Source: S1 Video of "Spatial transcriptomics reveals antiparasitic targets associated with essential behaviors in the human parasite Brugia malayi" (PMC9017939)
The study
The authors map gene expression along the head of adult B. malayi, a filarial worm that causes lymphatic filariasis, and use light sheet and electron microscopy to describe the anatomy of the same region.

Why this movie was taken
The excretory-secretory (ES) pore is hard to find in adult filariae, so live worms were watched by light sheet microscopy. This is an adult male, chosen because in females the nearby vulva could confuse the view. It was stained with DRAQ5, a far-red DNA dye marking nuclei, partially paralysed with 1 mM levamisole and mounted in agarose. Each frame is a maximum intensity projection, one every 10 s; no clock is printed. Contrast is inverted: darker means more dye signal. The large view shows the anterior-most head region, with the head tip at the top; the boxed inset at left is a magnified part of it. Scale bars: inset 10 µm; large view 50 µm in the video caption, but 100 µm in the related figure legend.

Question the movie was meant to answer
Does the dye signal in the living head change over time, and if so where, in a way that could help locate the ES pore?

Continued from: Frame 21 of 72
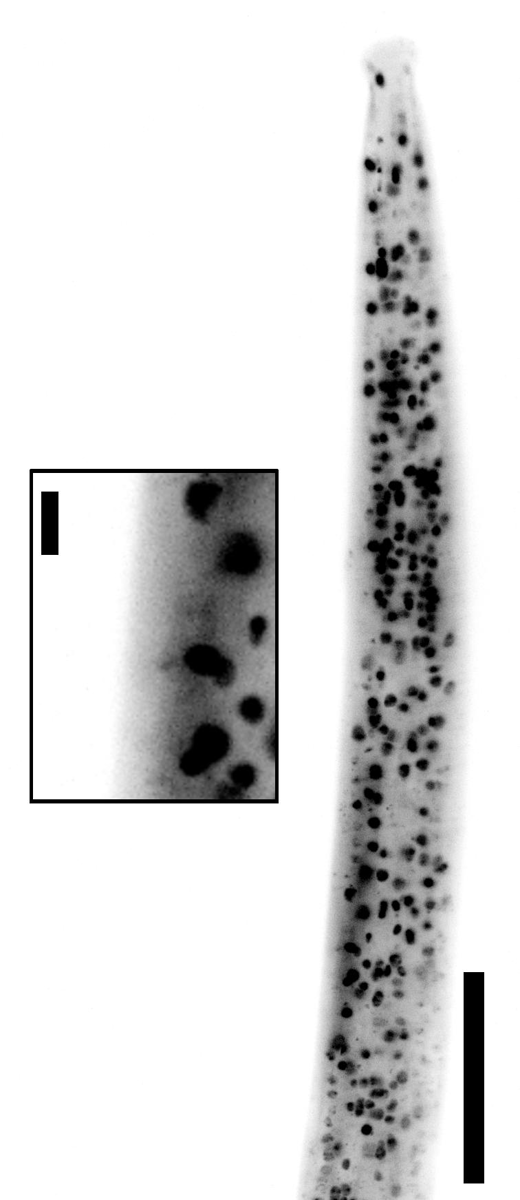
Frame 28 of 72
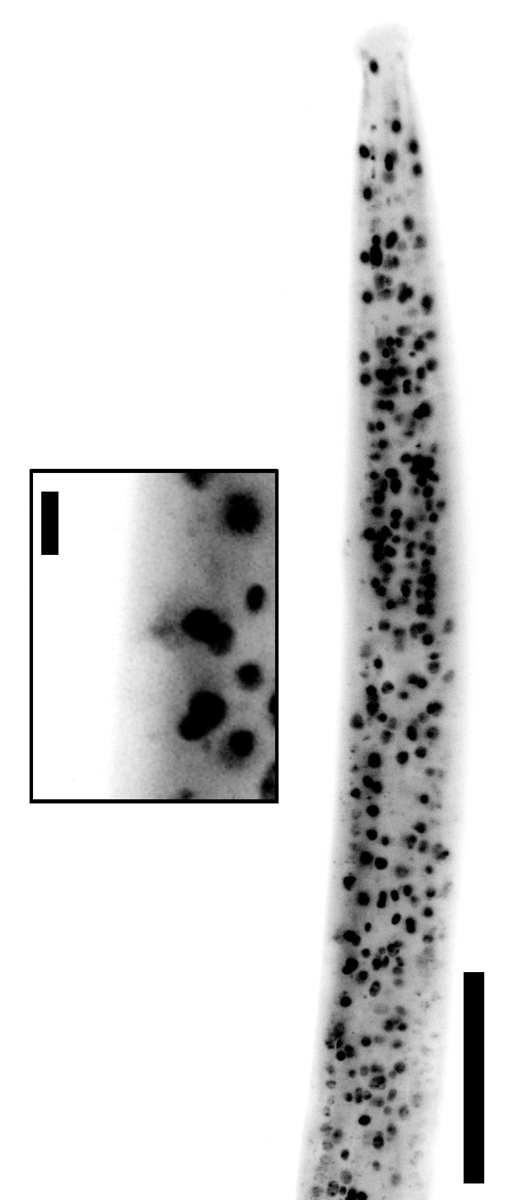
The worm's flank is slowly clearing around the nuclear pair, and the small structure on the pair's surface side emerges again from the haze. Over 70 s the haze beside the pair pales by about a third and the trace ahead almost disappears. Further along the flank a faint stain persists, now over more than 150 µm, so much of the dye has spread within the worm rather than left it.

The thin spur becomes a granular wedge reaching several micrometres toward the cuticle, much like the haze before the pulse. Its own signal stays nearly level while its surroundings pale, so it is being uncovered, not visibly refilled. It is somewhat darker than before the pulse, which could be retained dye or remaining haze over it. An ES duct or cell that keeps dye, or stained cytoplasm, would fit equally well.

The head advances, slips back and advances again, ending about 5 µm forward by the inset's scale, and the wedge travels with it. Neighbouring nuclei stay sharp, so a focus change explains little. The wedge reaches no visible opening, and no second release follows yet.

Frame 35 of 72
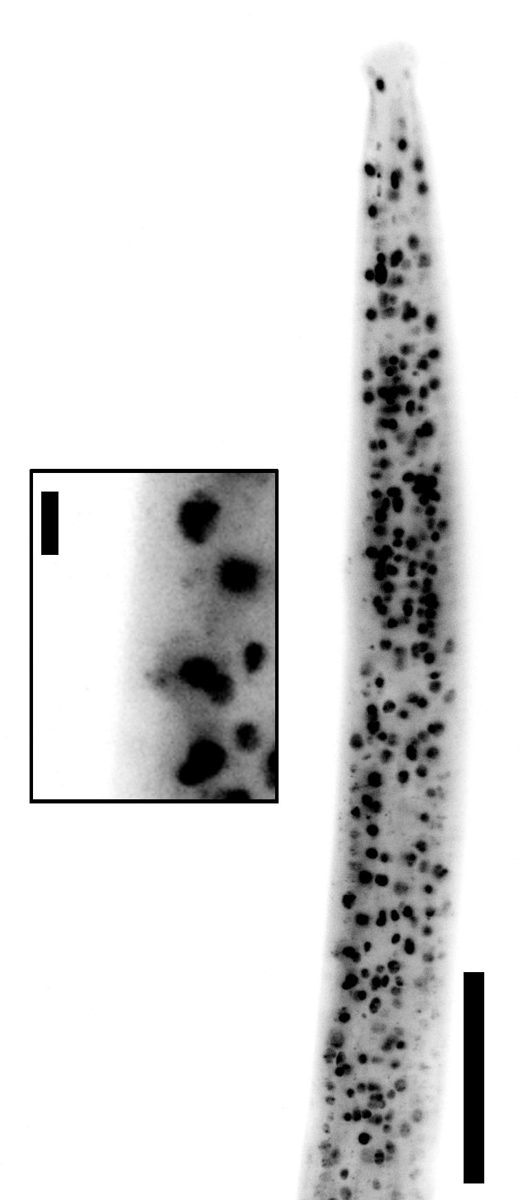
The worm keeps rocking its head without a second pulse at the candidate site, where the small structure holds its signal. The flank nuclei stay nearly still for about 20 s, edge forward, slip back about 8 µm by the inset's scale, recover most of that, then retreat about 8 µm in the final 10 s. Nuclei at the tip and rear move almost equally, so residual muscle activity or recoil behind this region probably still carries the head as a unit.

The wedge beside the nuclear pair stays attached through each reversal and keeps its reach toward the cuticle. It looks slightly more granular at the end, but one neighbouring nucleus also softens, so a small roll or focus change could explain that. Steady signal fits a duct or cell that retains dye, or stained cytoplasm. The haze along the flank has stopped fading at about a third of its peak, so dye lingers there without visibly leaving.

Near the end a fainter haze appears abruptly on the opposite side of the body, level with the rear crowded nuclei and far ahead of the site. Dye is therefore not released at one place only, although a slight roll could contribute. The wedge still reaches no visible opening.

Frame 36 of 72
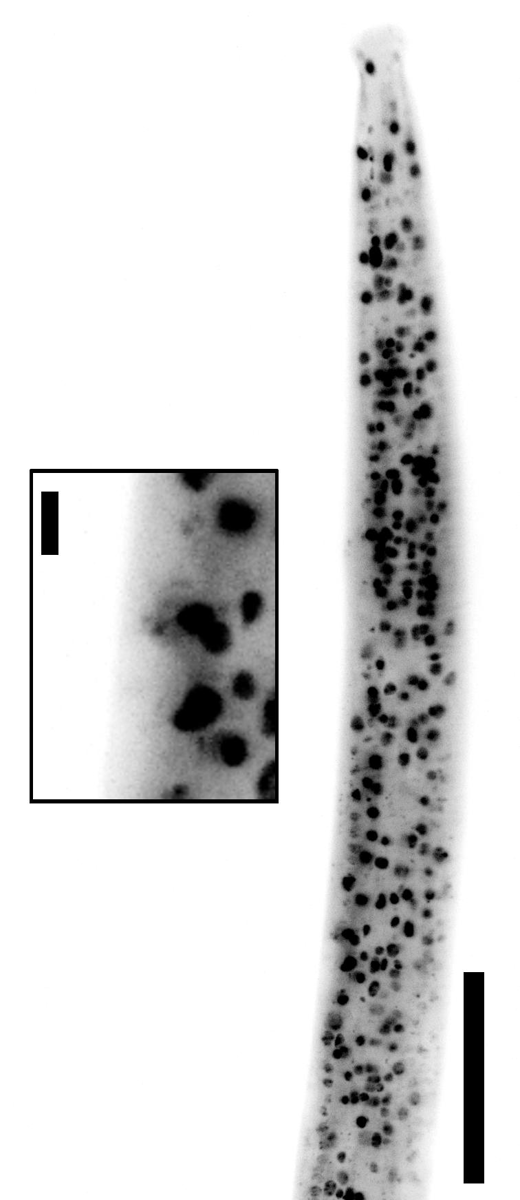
The worm pushes its head forward again without a second dye release at the candidate site, reversing its last retraction. In 10 s the flank nuclei advance about 8 µm by the inset's scale. Nuclei at the tip, middle and rear move forward almost equally, so the head is carried with little stretch, probably by recoil or muscle activity behind it. The tip also swings sideways by several micrometres while the flank at the nuclear pair hardly does, a bend confined to the front of the head.

The wedge beside the pair keeps about the same overall strength but resolves into a thin spur ending in a granular spot toward the cuticle, with a faint arc of haze ahead of it. The partner nucleus that had softened sharpens too, so the earlier change was probably a small roll or focus change, not dye loss. The spur-like shape would suit a duct or cell process holding dye, though stained cytoplasm could look similar. It reaches no visible opening, and the flank ahead shows no new cloud.

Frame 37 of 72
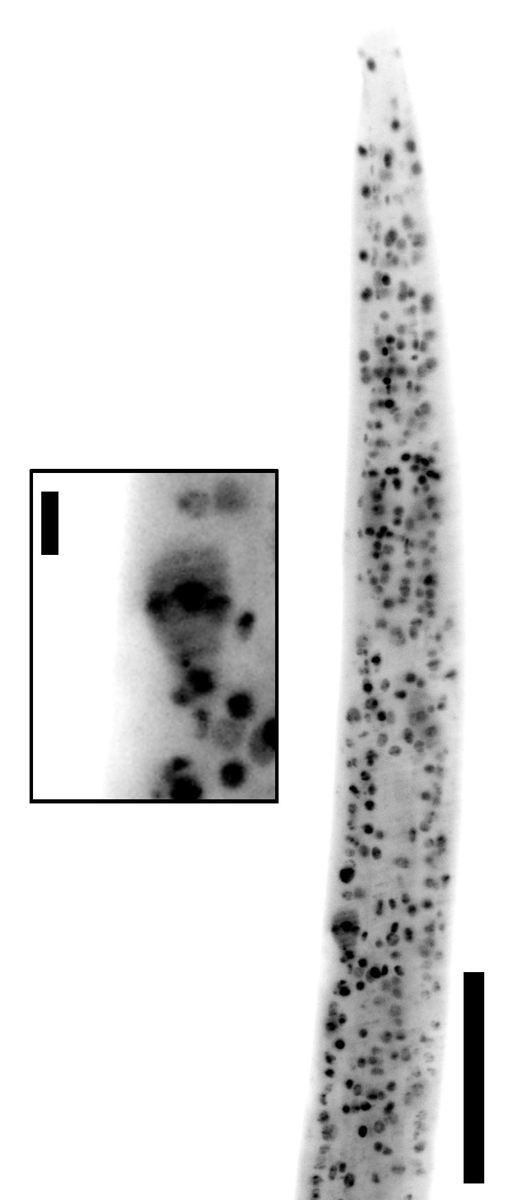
The worm now shows a compact, dye-filled territory at the candidate ES site, but whether this is a second pulse is uncertain. Nuclei throughout the head become paler and more separately resolved at once, while the tip pattern still matches the same animal. Flank and inner nuclei also shift in opposite directions lengthwise. A new recording, depth range or contrast setting, perhaps with a roll, is likelier than worm-wide dye loss in 10 s, so timing across this step is unsafe.

The local signal still stands out because it is strong where the other nuclei have paled. A dense lobed bar lies crosswise where the nuclear pair was, its outer lobe near the spur's granular spot. Haze spreads about 20 µm lengthwise, tapering tailward, with faint crosswise bands. This bounded shape would fit dye in an ES cell or duct, or trapped beneath the cuticle. No external plume or opening is visible; subsequent clearing would support another pulse.

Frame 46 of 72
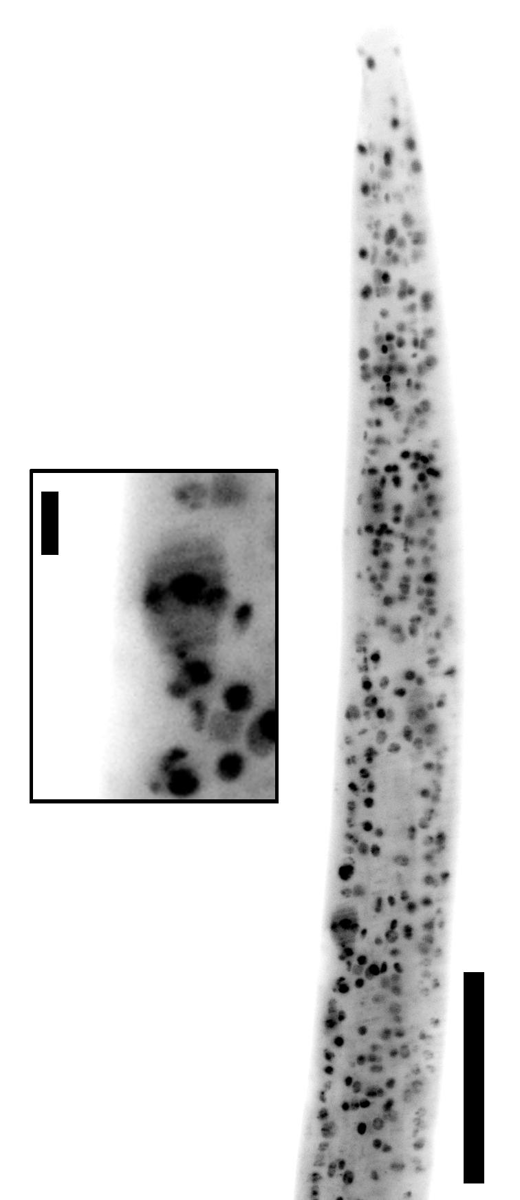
The worm is holding the dye in this compact territory, not releasing it. The dense three-lobed bar and surrounding haze keep the same shape and strength for about 90 s, whereas the first cloud lengthened and paled visibly with each frame. This weakens my suggestion of a second pulse at the previous step. The signal more likely sits in an ES cell, duct or neighbouring tissue; the central lobe could be a nucleus. Nothing in this interval amounts to clearing.

The head meanwhile advances about 3 µm, pauses, retreats about 8 µm in stages, then recovers about 6 µm in the final 10 s. Tip and flank nuclei move almost equally, so the drive probably still lies further back. The territory rides along without smearing or leaking, so these movements alone do not empty it. The other nuclei stay pale, supporting a changed recording or setting. No opening or external plume is visible.

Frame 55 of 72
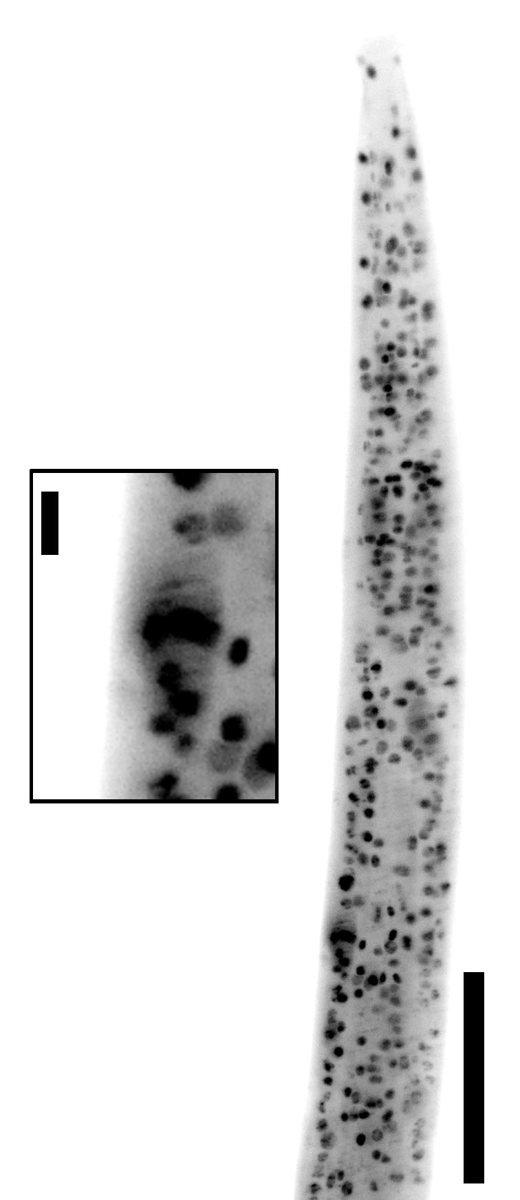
The worm probably releases a second, smaller pulse of dye at the candidate ES site. For the first 30 s the head lies almost still, yet the site itself deforms. The territory's outer lobe shifts about 1 µm inward while the small nucleus behind it shifts about 1 µm outward. A faint smudge then appears abruptly at the body edge beside the territory. Ten seconds later haze spreads around the territory in all directions, and by 50 s its three lobes have merged into one dense band that is almost twice as large. The head jerks during that acquisition, doubling nuclei elsewhere, but the band stays dense once they sharpen.

The haze then thins, unmasking the nuclei behind it, while the band remains as a dark arc with fine crosswise bands ahead of it. Local squeezing followed by escaping fluid would fit, with dye collecting in a duct, a cell or beneath the cuticle; a slight roll could mimic the deformation.

The edge smudge precedes the haze and fades with it. It is the first hint of dye at the outer surface, though too weak to prove release or mark the pore. The head retreats, advances and retreats again, ending about 5 µm back; the haze appears before the main retreat, so that movement did not start it.

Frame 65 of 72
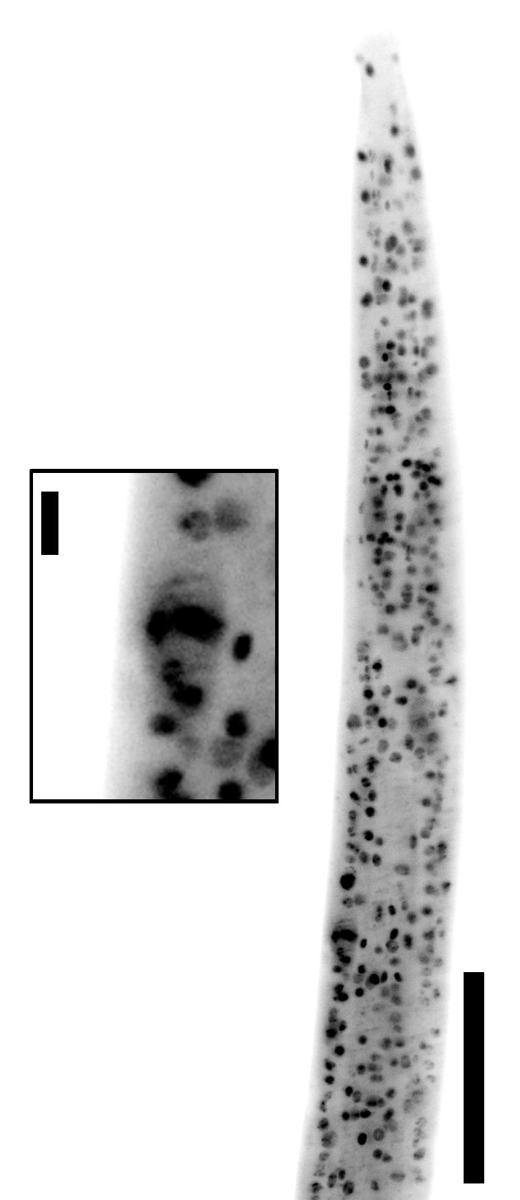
The worm is retaining dye at the candidate ES site after its probable second pulse, with no third release. Over about 100 s the arc stays dark, although its darkest area shrinks by roughly 15% as the haze around it thins. Its outer lobe partly separates again from the larger inner one, so either the dye joining them is draining or thinning, or a slight roll is exposing the gap. A roll probably contributes, because one small nucleus behind the arc fades while its neighbour sharpens.

Fine crosswise bands persist ahead of the arc and become clearer behind it as haze thins. They stay with the tissue, so dye may be lodged along cuticle rings or just beneath them, though DRAQ5 cannot show which layer holds it.

The head shuttles forward and back by up to about 8 µm, ending near where it began, without dislodging the dye. The smudge at the body edge fades steadily alongside the haze until it is no longer evident. That ties it to the pulse, but does not show whether the dye there lay inside or outside the cuticle. The site remains a strong candidate, but the opening is unseen.

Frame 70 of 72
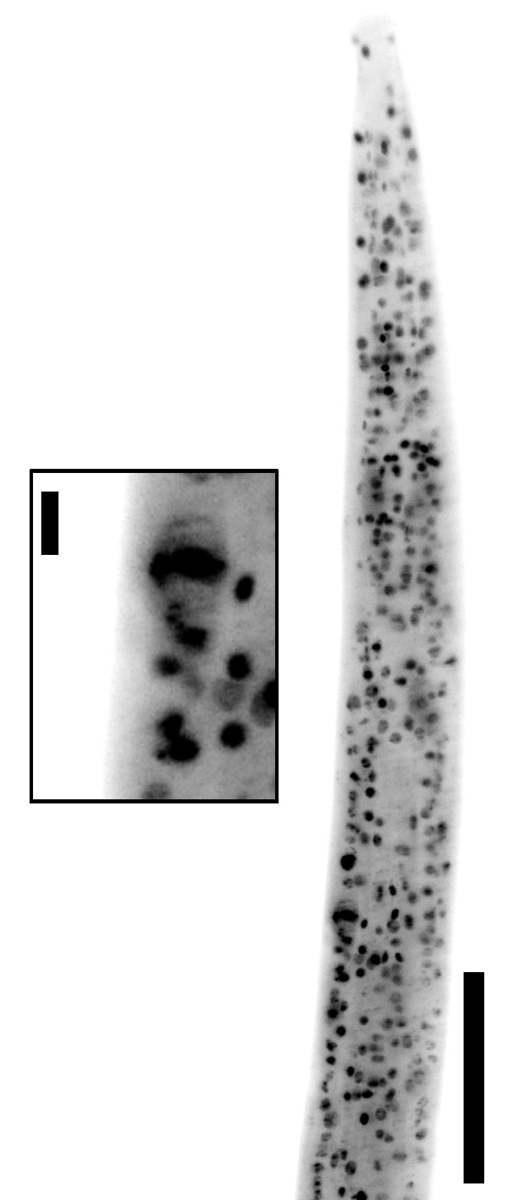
The worm is still holding dye at the candidate ES site, with no third release over these 50 s. The dark arc stays dense, and the crosswise bands ahead of and behind it keep their places relative to the neighbouring nuclei. Dye lodged in a duct, a cell or beneath the cuticle would fit better than freely flowing secretion.

The head shuttles forward and back by up to about 5 µm, then advances about 8 µm in the final 10 s by the inset's scale. Nuclei at the tip and rear move almost equally, so the drive probably still lies further back. Even this fast push neither smears nor empties the arc.

The gap between the outer and inner lobes looks narrower by the end, without a fresh cloud of haze. That favours a slight roll over draining as the reason the lobes seemed to separate earlier. Nothing appears outside the cuticle, so the site remains a strong candidate with its opening unseen.

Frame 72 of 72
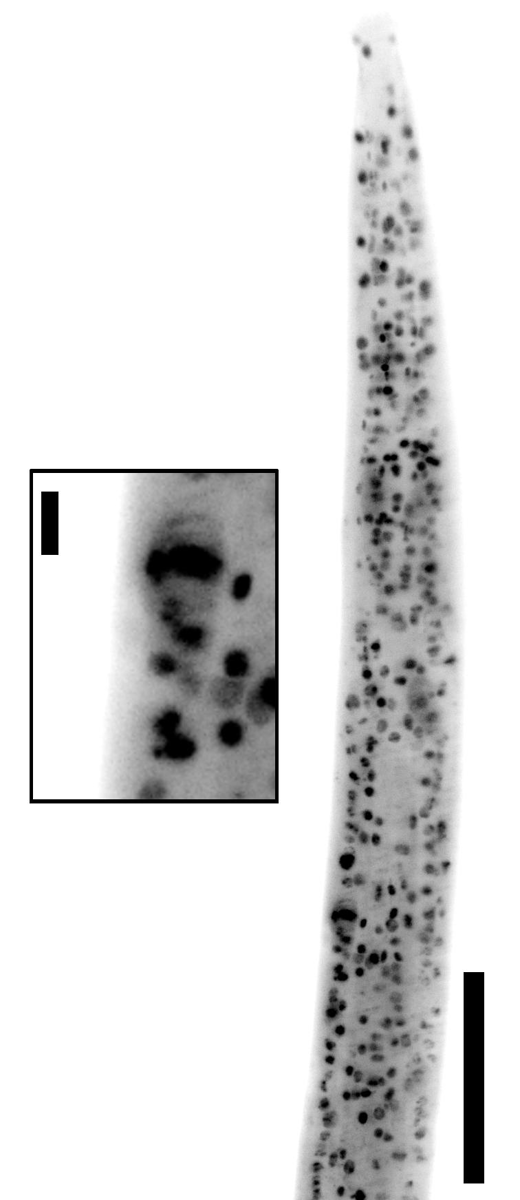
The worm ends the movie holding dye at the candidate ES site, with no third release. Over these last 20 s the flank nuclei move only about 1 µm forward and mostly back, so body-wall muscle is nearly quiet. The dark arc keeps its density and joined lobes, and the faint bands ahead of it persist. Those behind soften slightly, too little to call clearing.

Across the movie, local dye signal does change at this site: one large pulse that spread along the flank, then a probable smaller one that left this retained arc. Intermittent discharge through an ES duct, with some dye held back in a duct, a cell or beneath the cuticle, would explain both. Leakage from damaged tissue is not excluded, because a deep streak and a faint haze on the other flank showed that dye can also appear elsewhere. The apparent recording change between the two pulses makes their exact match less secure.

The arc lies roughly 0.4 mm behind the head tip if the larger scale is 100 µm, which agrees with the inset. The site is where to look for the pore by electron microscopy; no opening or external plume was resolved here.

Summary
The worm's head is a cuticle tube over hypodermis and longitudinal muscle, enclosing the pharynx and nerve ring. In nematodes generally, an ES cell empties through a duct to a ventral pore. Here DRAQ5 marks nuclei and, mainly at one flank site, signal that nuclei cannot explain. Partially paralysed muscle rocked the head by up to about 8 µm throughout.

Until 120 s a steady haze lay beside a nuclear pair at this site, while from 90 s a small deep streak spread tailward near the midline about 0.25 mm behind the tip and faded. At 130 s (frame 14) a dense cloud 50–65 µm long appeared at the site within one 10 s interval. It thinned over the next minute or more by spreading along the flank. Nuclei reappeared intact, one ahead of the pair was left darker, and the original structure was uncovered.

At 360 s (frame 37) nuclei across the head changed abruptly, probably through a new recording or depth range, and a compact dye-filled territory stood at about the same site. At 480–490 s an edge smudge and then a haze appeared there, probably a smaller pulse, leaving a dark arc that persisted to 710 s. Intermittent ES discharge with retained dye would fit; tissue damage is not excluded.

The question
The movie answers this partly. Dye signal clearly changes over time, most strongly in one flank region roughly 0.4 mm behind the tip, taking the larger scale bar as 100 µm, which agrees with the inset. The strongest evidence is the cloud at frame 14 and its spread through frames 15–20. Frames 49–55 show a probable second, weaker pulse, and frames 55–72 a retained arc. Recurrence at about the same place makes this a strong pore candidate. However, dye also appeared at other places (frames 10–13 and, faintly, 34–36), so a sudden dye signal alone does not identify the pore. No opening or external plume was resolved, projection hides depth, and the break at frame 37 makes it uncertain that the early wedge and later arc are one structure.

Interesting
First, the cloud spread instead of vanishing: signal summed along the flank did not fall over frames 14–20, and a nucleus in its path turned dark and stayed dark. Much of the dye may have been released inside the worm and bound to DNA there. Confidence is moderate, because a maximum projection does not measure amount. Full image stacks with an independent fluid tracer inside and outside the worm would test it.

Second, similar or larger head retractions happened without a pulse (frames 18 and 21), so body movement alone does not trigger release. Before the second pulse the head was nearly still, yet the site deformed by about 1 µm over 20–30 s (frames 47–49). A locally controlled duct or valve is possible. In microfilariae, body pressure is said to hold the excretory pores closed, so that products must be expelled actively (PMC5391593). Confidence is high for the poor match with movement and low for a valve, since a roll could mimic the deformation. Many pulses should be compared with local movement at different levamisole doses, including none.

Third, crosswise bands beside the retained arc stayed with the tissue (frames 37–72). Dye or secreted material may lodge along cuticle rings or just beneath them; confidence is low. A cuticle co-stain, washing, and electron microscopy of the same site would show which layer holds it, and DNase treatment whether exposed DNA binds the dye.

